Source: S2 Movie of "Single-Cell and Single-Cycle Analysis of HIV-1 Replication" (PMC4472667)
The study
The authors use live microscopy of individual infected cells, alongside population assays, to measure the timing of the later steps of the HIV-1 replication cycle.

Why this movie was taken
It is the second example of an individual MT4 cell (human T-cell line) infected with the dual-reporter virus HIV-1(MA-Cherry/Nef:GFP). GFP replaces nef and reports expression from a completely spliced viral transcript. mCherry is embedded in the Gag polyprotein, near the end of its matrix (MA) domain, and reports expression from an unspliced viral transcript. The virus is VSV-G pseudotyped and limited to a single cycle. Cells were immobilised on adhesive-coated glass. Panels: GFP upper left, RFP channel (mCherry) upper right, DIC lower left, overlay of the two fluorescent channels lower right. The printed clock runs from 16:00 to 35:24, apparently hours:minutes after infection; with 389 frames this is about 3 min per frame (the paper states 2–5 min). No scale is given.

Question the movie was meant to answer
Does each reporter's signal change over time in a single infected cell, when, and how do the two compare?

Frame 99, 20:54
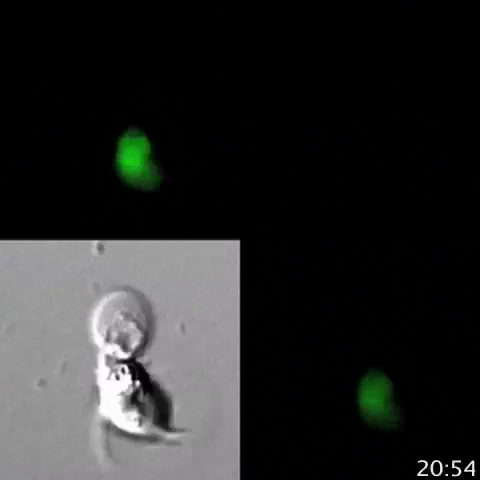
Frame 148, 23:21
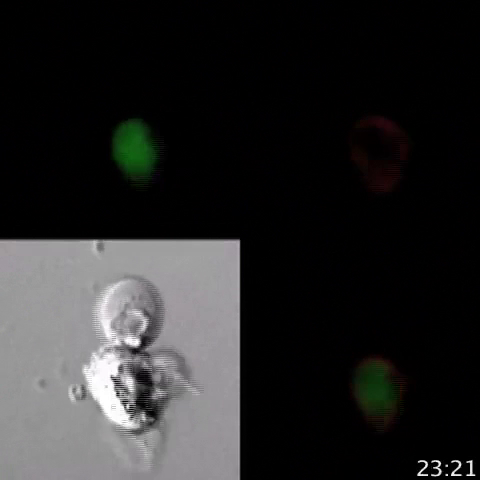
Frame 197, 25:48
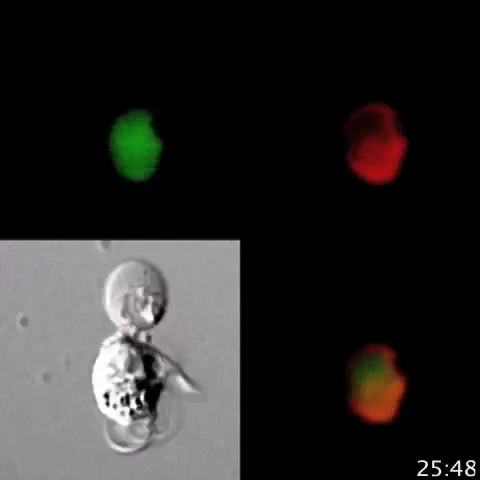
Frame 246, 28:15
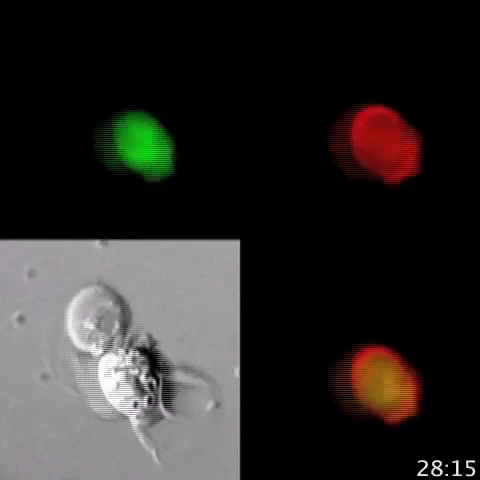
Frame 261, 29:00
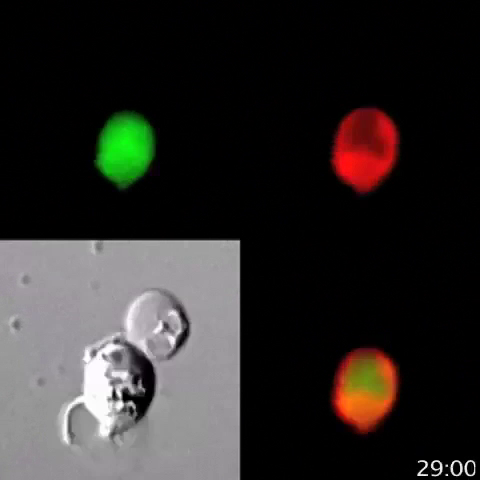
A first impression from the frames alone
GFP rises in two phases: a steep start, a plateau of about four hours that spans Gag onset, then a second climb together with Gag. Frames and earlier notes: GFP is a trace at 19:21, strong by 20:06 and nearly level until about 24:30. It then climbs alongside Gag-mCherry to about four times its plateau, a minimum because of saturation. Known biology predicts that Rev should divert RNA away from the completely spliced class, so a plateau at Gag onset is plausible, but a strong late regain of the spliced product is not expected from a simple early-to-late switch. Inference: transcription may step up late and feed both classes. Possible causes are further Tat amplification, G2 arrest raising LTR activity, recovery of splicing, a second provirus switching on, or plain accumulation of stable GFP. A constant synthesis rate of stable GFP would give a steady rise without a plateau, so at least one rate probably changed.

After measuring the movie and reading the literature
Early HIV reporter stalls, then climbs with Gag
In 3 of the 4 dual-reporter cells examined, including this one, the signal for early HIV genes rose, stalled while Gag expression began, and rose again about two hours after Gag became visible; the paper reports the stall, while the second rise is only drawn in one of its plots.

HIV-1 first makes fully spliced messages (Tat, Rev, Nef); once Rev accumulates, unspliced RNA is exported and Gag is made. Here GFP in the nef position reports the first class and mCherry in Gag the second. Does early expression rise once, or stall and rise again?

What cannot be tested comes first. Nothing in the movie measures RNA, Rev, Tat or cell cycle, and only 8-bit display data exist. The cause is therefore inference.

In this cell GFP appears at about 19:21 and nears its first level by 20:06. It is flat or slightly falling until about 23.9 h (-6% of plateau per hour), then climbs at +26% per hour. Gag becomes visible at 21.8 h, inside the stall. Integrated GFP doubles while essentially unsaturated and ends about fourfold, half clipped.

Counts: the full stall-then-climb within nine hours appears in 3 of 4 dual-reporter cells (this one, S1, and S4 with colours swapped) and 3 of 6 cells overall. S3, near its display ceiling, lacks it; S5 and S6, without a Gag reporter, only slow within that window. In the three positive cells the climb starts 1.8-2.2 h after visible Gag.

Evidence against a large climb: by median or near-maximum intensity it is only about 1.1-1.3-fold at nine hours, against 1.85-fold integrated in this cell, and the near-maximum dips during the stall. Area, thickness and gamma thus affect its size. They do not readily explain its presence: round frames alone keep it, both gammas tried keep it, and GFP is similar in Gag-poor and Gag-rich areas, which excludes bleed-through.

The source paper states that the early reporter 'plateaued, or increased less rapidly', calls this unexpected and suggests Rev diverts transcripts from splicing. One of its two example cells visibly climbs again, undiscussed; the other barely does. S2 and S3 Figs mostly cover ten-hour windows with single-sigmoid fits; S1 Fig holds only percentages of positive cells.

The first reader is right that a rate probably changed: constant synthesis of stable GFP gives no stall. Bleaching balance is unlikely but GFP bleaching was not measurable. Rising transcription feeding both classes under continued Rev diversion is the simplest account; G2 arrest remains open, and a second provirus is disfavoured by the stated low MOI. A Tat-Rev model allows oscillation, in theory and for macrophages.

Verdict: real, its main feature published, the second climb under-described and variable. The authors' raw traces beyond ten hours in their 59 cells would settle how common it is.

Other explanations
1. Imaging, thickness or display effect making much of the climb: about 20%. For: integrated climb (1.85x) exceeds median climb (1.30x), widefield, unknown gamma, shape dependence. Against: a monotonic display curve keeps a stall a stall; Gag rises steadily in the same frames; three movies with different scaling; the paper's 12-bit traces also stall.
2. Transcription step-up from G2 arrest/Vpr: about 10%. LTR activity is reported highest in G2 (PMC3899331, HeLa). Untested here.
3. Photobleaching or turnover balancing constant synthesis: about 5%. Against: plateau reached in under 1 h in main, whereas mCherry-A3G falls only 2-5%/h before onset (other fluorophore, other cells), and constant synthesis would not re-accelerate. GFP bleaching itself was not measurable.
4. Second provirus or unintegrated DNA: about 5%. Methods state MOI low enough for one provirus per cell; not checked in this cell.
5. Constant-rate accumulation of stable GFP: under 3%; no flat stall expected.
6. Bleed-through: about 2%; spatial test and colour swap.

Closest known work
Nearest: PMC4472667 (source, opened). Same cells; stall described and tentatively ascribed to Rev; a second climb visible in one plotted cell. Left as new: measuring the climb as a separate phase, its start about 2 h after visible Gag in 3 of 4 dual-reporter cells, and its cell-to-cell variation.
PMC4303933 (opened, passages): Tat-Rev model predicting oscillatory dynamics of viral products; same feedback logic, but theory for macrophages, no single T-cell traces.
PMC3899331 (opened, passages): Vpr G2 arrest in HeLa; states LTR is most active in G2; no early/late reporter.
PMC11878058 (opened, passages): dual-fluorescent Rev-export reporter, flow endpoints in the passages read; no single-cell time course found.
PMC5646755, PMC5094736 (abstracts in search only, not opened): Tat feedback and LTR bimodality; onset timing after cell-to-cell spread. Neither abstract describes a second early-reporter phase.

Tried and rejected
Whole-trace fits were misled by late clipping in S1 and S3 (second breakpoints 38.5 and 34.9 h) and replaced by an onset+9 h window. The S4 'area above 60' fit tracked brightness crossing that level and was not used; S3 and S5 breakpoints moved with the measure used. Rejected as the cause of the stall in main: repeated frames, saturation, bleed-through. Not rejected: thickness and display gamma as contributors to the size of the climb. Eight literature searches found no paper describing a second climb of a spliced-RNA reporter; the search covers titles and abstracts of open papers only.

